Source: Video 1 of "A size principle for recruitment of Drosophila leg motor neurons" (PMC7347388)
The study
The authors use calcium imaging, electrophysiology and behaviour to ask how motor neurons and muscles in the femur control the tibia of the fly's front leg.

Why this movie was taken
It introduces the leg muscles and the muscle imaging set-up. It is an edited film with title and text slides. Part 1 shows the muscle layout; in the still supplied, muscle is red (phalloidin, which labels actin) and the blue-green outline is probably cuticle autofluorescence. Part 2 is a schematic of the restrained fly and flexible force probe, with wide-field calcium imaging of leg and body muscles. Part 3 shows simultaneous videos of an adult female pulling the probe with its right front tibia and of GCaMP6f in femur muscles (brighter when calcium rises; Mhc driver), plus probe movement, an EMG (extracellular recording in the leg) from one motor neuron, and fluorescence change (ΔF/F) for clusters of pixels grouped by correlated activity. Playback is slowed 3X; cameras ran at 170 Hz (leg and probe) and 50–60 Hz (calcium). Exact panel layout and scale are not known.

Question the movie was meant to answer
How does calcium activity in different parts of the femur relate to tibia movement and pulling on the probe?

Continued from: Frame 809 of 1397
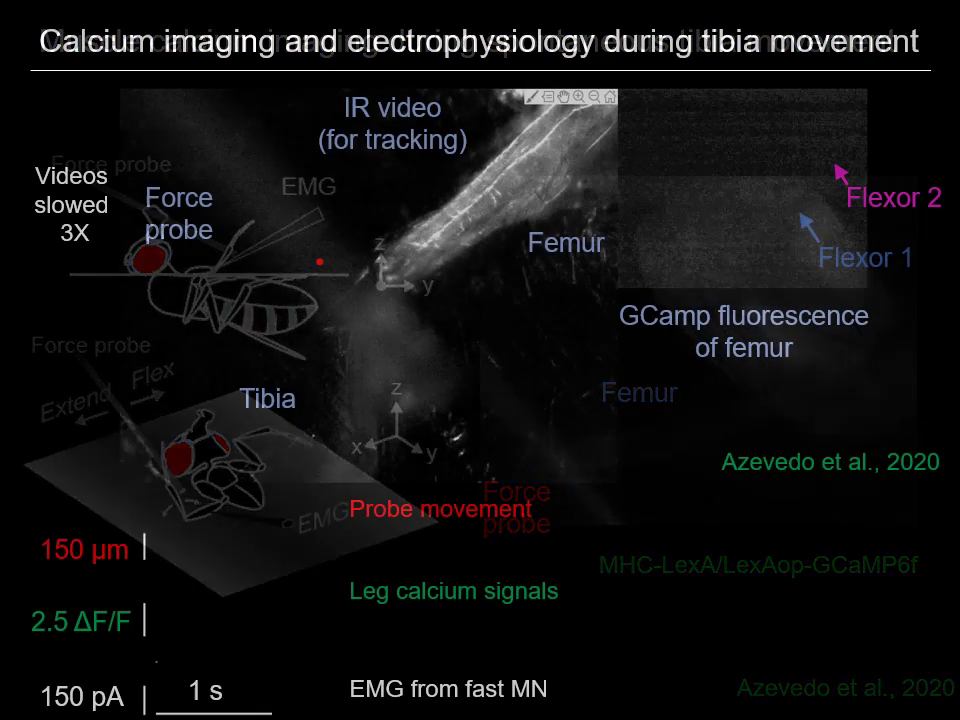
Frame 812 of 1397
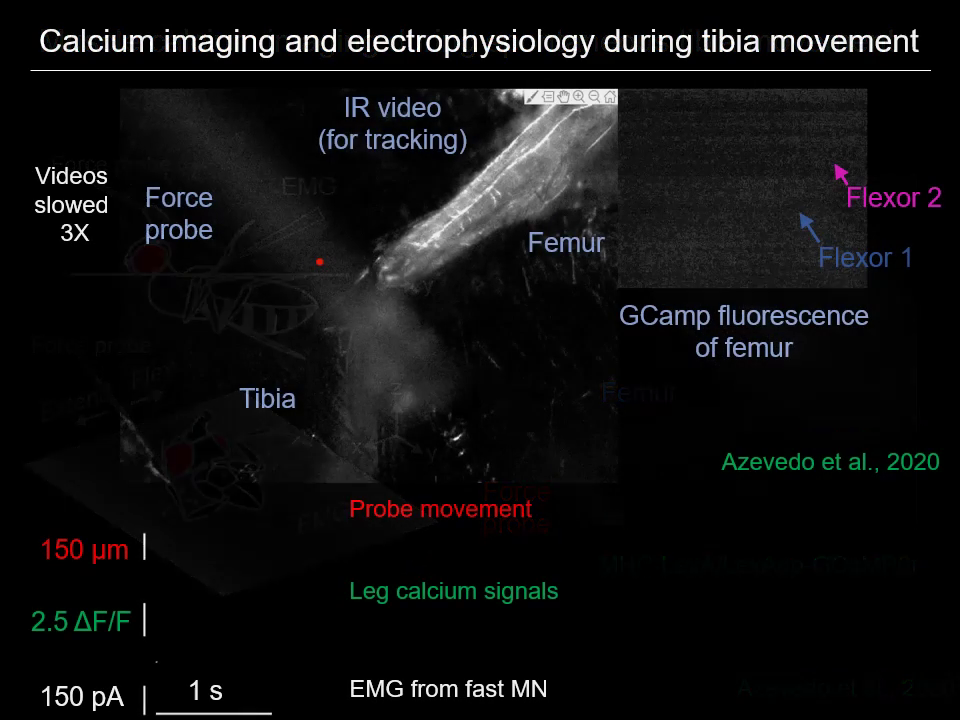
Nothing can yet be said about the flexors, because the muscle gives no usable calcium signal. The patch near the Flexor 1 arrow has vanished along with the thoracic image, confirming that it was never femoral calcium. What remains in the GCaMP6f view is nearly uniform noise without a clear outline of the femur. Resting muscle that carries the sensor should glow at least faintly, so the excitation light is probably off, and this darkness is not evidence of low calcium.

Under infrared light the femur and hazy tibia only become clearer as the old slide finishes fading. The unchanged knee angle therefore does not show that the fly is actively holding a posture; the bent knee could reflect muscle tone, joint stiffness or contact with the probe. A dot near the knee probably marks the tracked probe, but no probe, calcium or EMG trace has begun, so the fast motor neuron's state is unknown.

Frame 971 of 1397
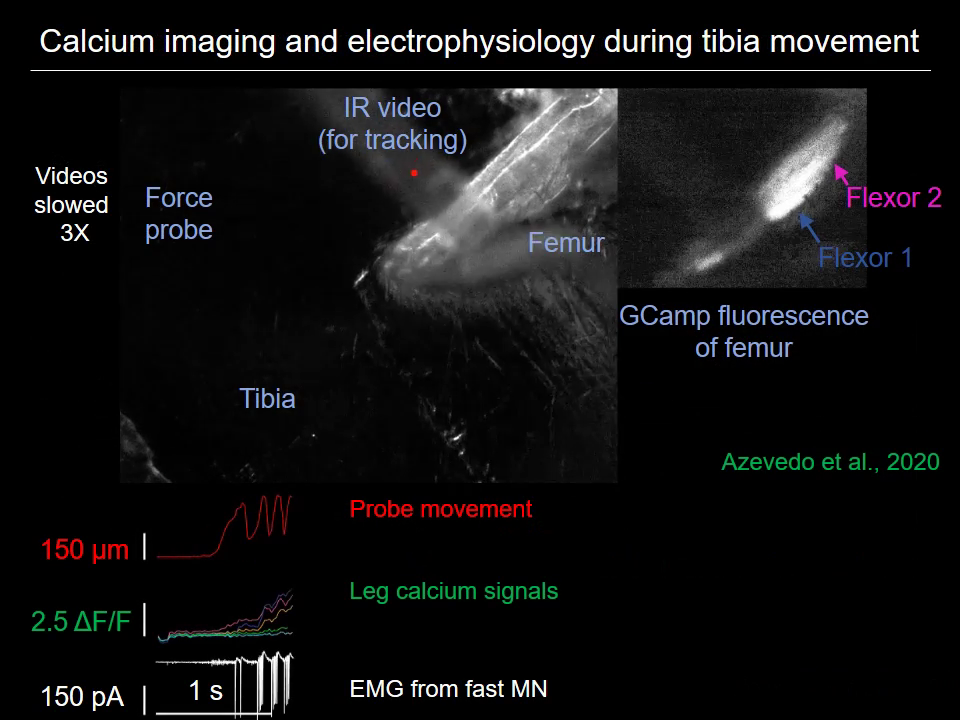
The fly begins a strong tibia flexion without the fast motor neuron and then adds it. About 0.5 s into the traces the EMG baseline thickens with small potentials as the tibia starts to swing under the femur. One calcium cluster, whose trace appears matched to the Flexor 2 label, starts to climb. The probe has bent by roughly 200 µm by the time of the first large spike, about 0.2 s later, on its way to a first peak near 300 µm. Other flexor motor neurons therefore probably start the pull, though the small potentials could include neurons to other muscles.

The cluster apparently matched to Flexor 1 stays nearly flat until that first large spike, then climbs and overtakes. Spike bursts accompany three rapid re-pulls at roughly 7 Hz, with partial recoil between them, probably as flexors relax against the spring.

GCaMP6f brightens first in the proximal femur near Flexor 2, then along the flexor edge at Flexor 1. That edge looks broken near the knee only when the probe swings across it; at each recoil it is continuous. Two clusters change far less. The active clusters ratchet upward through the recoils, consistent with summed calcium and slow sensor decay, so calcium does not report instantaneous force. The dim, whole-femur glow before movement is the baseline.

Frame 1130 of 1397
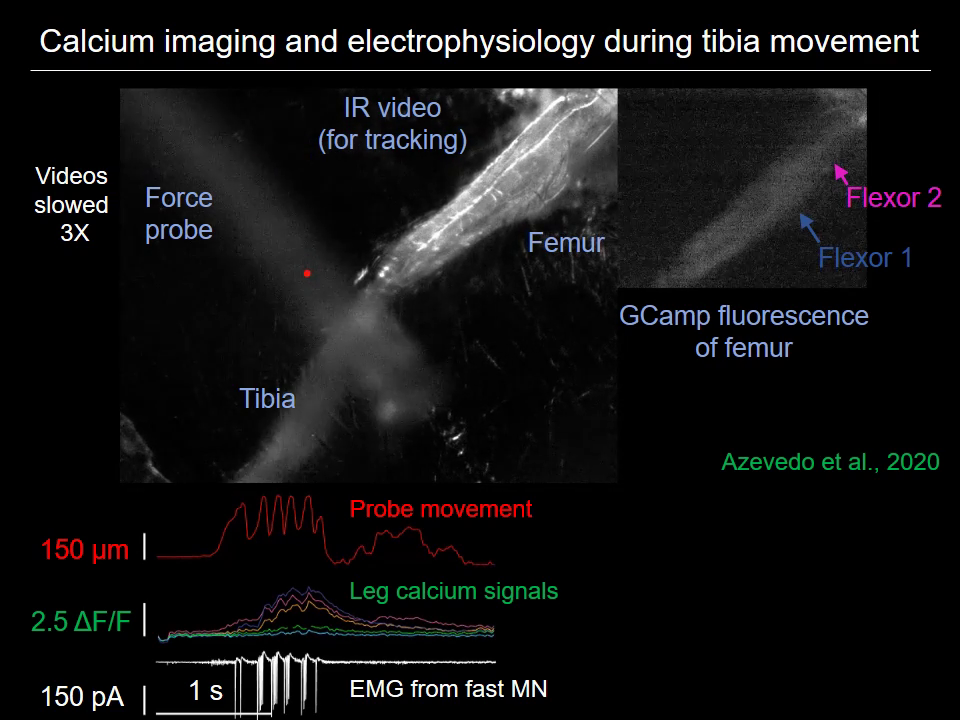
The fly ends its strong flexion, pulls again more weakly without the fast motor neuron, then opens the knee. After further re-pulls and a final large spike near 1.4 s, the probe drops within about 0.15 s to roughly 40 µm beyond its starting position. It later settles at the same level, so the tibia was probably loading the probe lightly at the start.

A slower, uneven pull lasts from about 1.7 to 2.7 s, roughly half the earlier size, with no large spikes. The cluster apparently matched to Flexor 2 rises again by about 0.3 ΔF/F and holds while the Flexor 1 cluster keeps decaying. The weak pull thus has its own local calcium signal in the proximal femur, as expected if motor neurons other than the fast one drive it. The Flexor 1 edge, bright after the strong bout, simply fades, reflecting lingering calcium and sensor decay.

The tibia then opens nearly in line with the femur. Most of this opening comes after the probe has stopped moving, so probe recoil cannot account for it. A patch in the half of the femur opposite the flexor edge begins to brighten. It may be tibia extensor, whose tendon lies in the dorsal femur [PMC4740448], although the rise is still small.

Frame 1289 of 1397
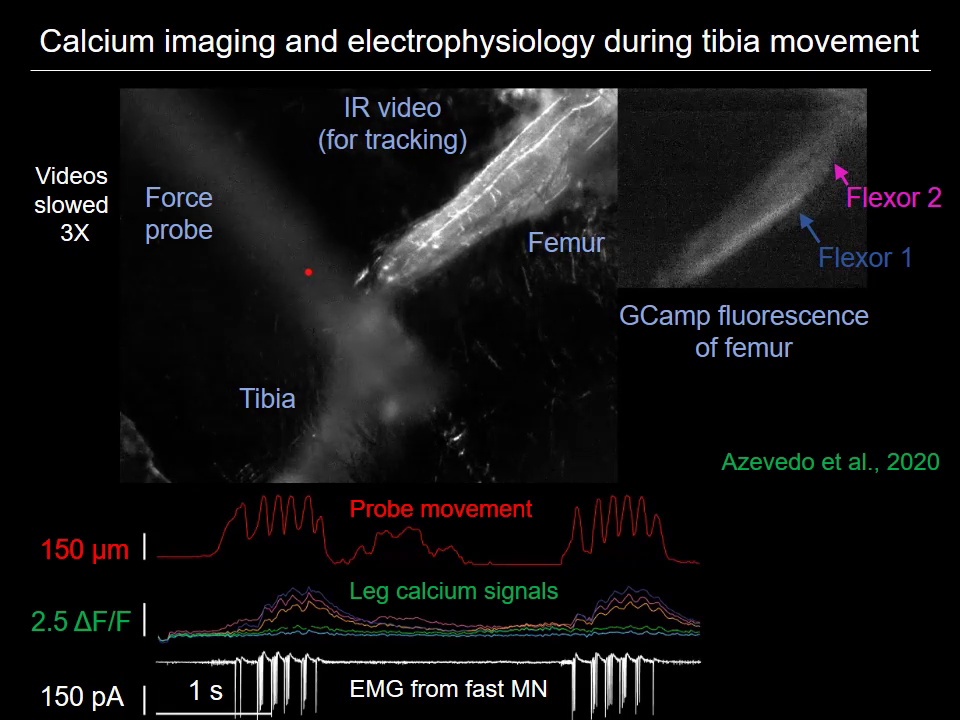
The fly first holds its tibia nearly straight, then repeats the strong flexion. For about half a second the knee stays open, the probe rests and the EMG is quiet. Meanwhile the femoral patch opposite the flexor edge keeps brightening and the flexor signal near the knee fades. Two clusters creep up by roughly 0.3–0.5 ΔF/F. Extensor fibres probably hold the knee open, but the femur also contains the long tendon muscle [PMC13722416], and the patch brightened in the strong pulls too, so the muscle is not certain.

The tibia then re-engages the probe as small EMG potentials return. Large spikes begin about 0.1 s later, sooner than before but again after movement has started. Spikes or short bursts accompany five re-pulls at about 8 Hz, ending just before the probe recoils.

The main calcium clusters climb to heights similar to those of the first bout while two stay low, suggesting that the fly reuses much the same flexor motor pool. Calcium builds across re-pulls of nearly equal size, so it tracks accumulated activation better than momentary force. Both flexor regions light up early, but the edge by Flexor 1 glows longest, perhaps from later drive or slower calcium clearance.

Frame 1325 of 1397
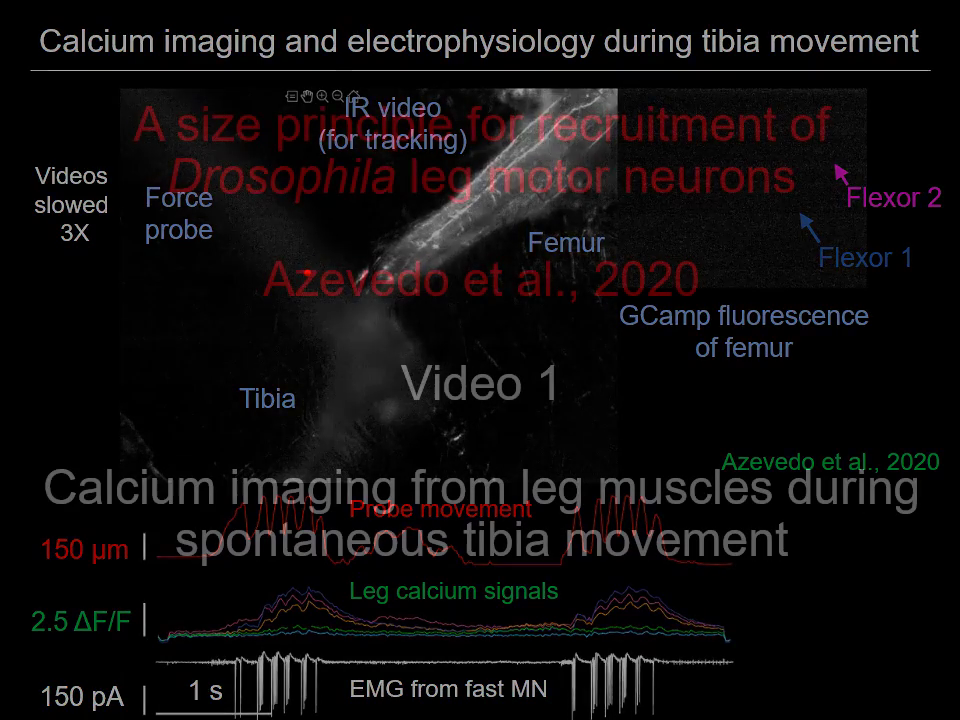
The fly's flexors are relaxing after the second bout. Over about 0.2 s the fast motor neuron stays silent and the probe stays at rest. The active calcium clusters sink to about 0.5 ΔF/F above their starting level, from peaks of roughly 2.3 to 3.6. The partly open knee opens slightly further as this calcium falls, so the residual signal is not accompanied by a new pull. It probably reflects calcium clearance and slow sensor release.

The femur then goes black between neighbouring frames, and even the flat clusters dip together. Muscle calcium could not clear so uniformly and abruptly, so the excitation light probably went off. The traces begin with a similar low point.

The closing title names a size principle, in which slow, weak motor neurons are recruited before fast, strong ones. Both strong bouts fit, because movement and small EMG potentials precede the first large spikes, by about 0.2 and 0.1 s, and the weaker pull never adds large spikes. The neurons behind the small potentials are not identified, however, so the recording cannot establish the full order.

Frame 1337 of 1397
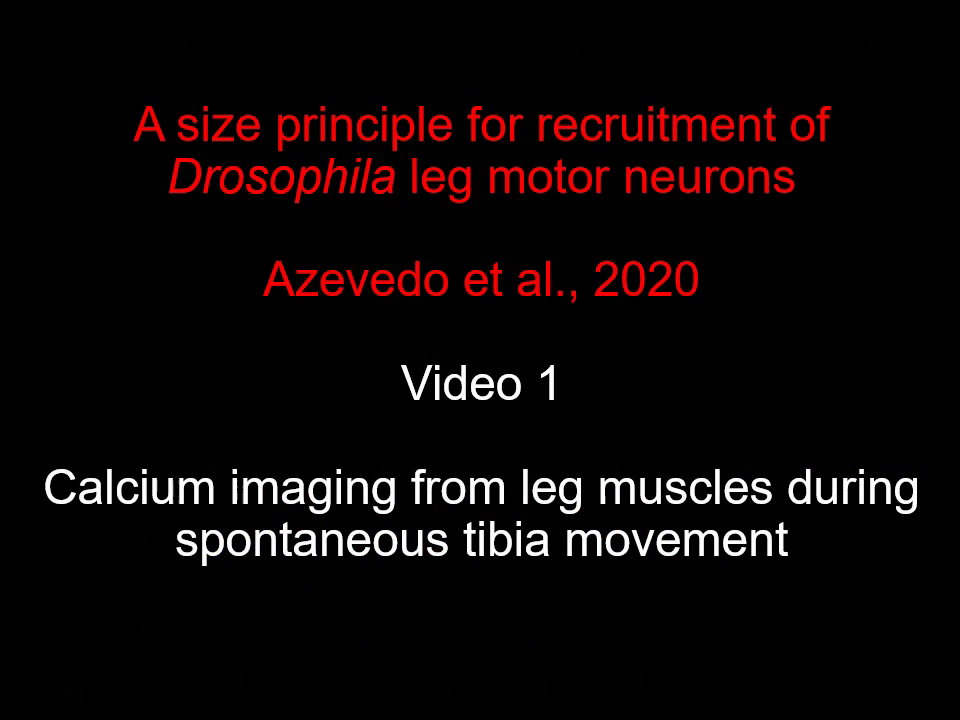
The fly does nothing new here: femur, tibia and recordings fade evenly into the closing title, so no muscle relaxes and no calcium falls in this interval. In the last visible posture the knee is partly open, a position that passive joint stiffness could help hold.

The recorded bouts leave a consistent picture. The fly's strong pulls combine fast motor neuron spikes with large calcium rises in several femoral clusters, including the flexor edge. Its weaker pull lacks large spikes and raises calcium mainly in the proximal region near Flexor 2. When the knee is held straight, a different femoral patch brightens slowly. Calcium therefore maps which muscle regions are engaged and how drive accumulates, rather than force moment by moment. That fits graded recruitment, but showing that slower motor neurons consistently fire first would need recordings from identified slow and fast neurons together.

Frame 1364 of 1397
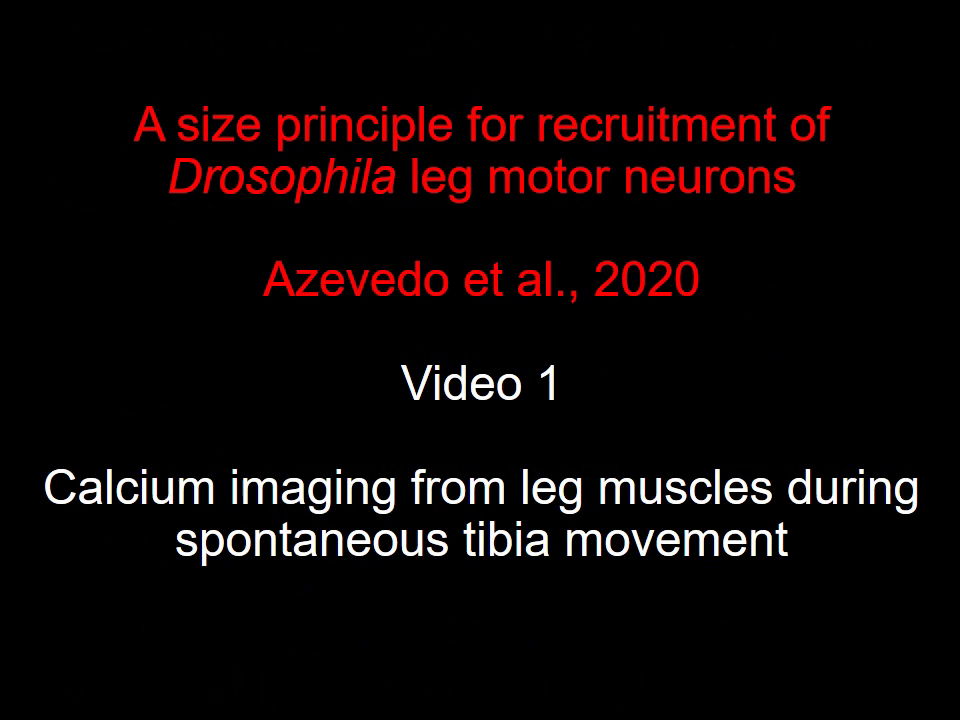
The fly's leg is no longer in view. The closing title holds unchanged, so this interval adds no evidence about muscle calcium, motor neuron firing or tibia force, and the last recorded state remains a partly open knee with flexor calcium close to baseline.

The title's "spontaneous" does matter for interpretation: the fly chose when and how hard to pull, so the movie shows which flexor regions and spikes accompany a pull, not which of them cause it. Testing cause would need individual motor neurons to be driven or silenced while probe force is measured.

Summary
The fly moves its tibia with striated femoral muscles that pull on the skeleton near the knee. The fixed leg (frames 98–371) shows these muscles and one motor neuron branching only in the proximal femur, a layout that would allow partial recruitment; the study's Video 2 labels what looks like the same fill as the intermediate tibia flexor neuron. In the wider live view (frames 515–790), the femur brightens with each bout of pulling and most during a sustained pull, while leg-base and thoracic muscles follow a different schedule. That clip then loops to its start.

In the femur recording (played from about frame 868 to 1310), the first strong flexion begins about 0.5 s into the traces, together with small EMG potentials and calcium near Flexor 2. Fast motor neuron spikes follow at about 0.7 s and end near 1.4 s, during re-pulls of up to roughly 340 µm. A weaker pull without large spikes lasts from about 1.7 to 2.7 s, about half that size. The knee then opens and is held nearly straight while a patch opposite the flexor edge brightens. After about 0.8 s with the probe at rest, a second strong bout recruits the fast neuron sooner, again after small EMG potentials. Calcium then falls to about 0.5 ΔF/F above its start before the light goes off.

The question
Partly answered. Different parts of the femur raise calcium with different movements. The proximal region near Flexor 2 rises before the fast neuron's spikes and again in the weaker pull. The flexor edge at Flexor 1 climbs only once those spikes begin, in both strong bouts (frames 971, 1130, 1289). A third region, perhaps extensor, rises slowly as the knee opens and is held open (frames 1130–1180). The relation to force is loose: calcium accumulates across re-pulls of similar size and outlasts the probe's recoil, so it tracks accumulated drive better than momentary force. The link between traces and regions rests on the labels and on matching brightness changes in the images. The movie covers one fly and two strong bouts, and it is correlational. It fits the size principle in its title (frame 1364), but the neurons that begin each pull are not identified.

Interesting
1. Strong pulls break into re-pulls at about 7–8 Hz, accompanied by fast motor neuron spikes or bursts (frames 971–1289). Anterior grooming in flies also cycles at about 7–8 Hz [PMC12844901], so a shared central rhythm is possible, but proprioceptive feedback or leg–probe mechanics could also set it. The rhythm is clear, its source unknown. Change probe stiffness, or silence leg proprioceptors, and see whether the frequency shifts.

2. Pulls without fast spikes still move the probe by about 200 µm, with calcium mainly near Flexor 2 (frames 1030–1100). In Video 2, about 100 slow-neuron spikes move the probe only 1–2 µm and a few intermediate-neuron spikes only several µm, so several motor neurons probably act together. Moderately sure. Record or silence identified non-fast flexor neurons during spontaneous pulls.

3. The knee opens mostly after the probe has stopped, while calcium rises in a patch opposite the flexor edge (frames 1108–1180). This suggests active extension rather than recoil. Moderately sure, because the patch also brightens in strong pulls and another femoral muscle could lie there. Express the sensor only in extensor fibres, or silence extensor motor neurons and test whether the tibia still opens.

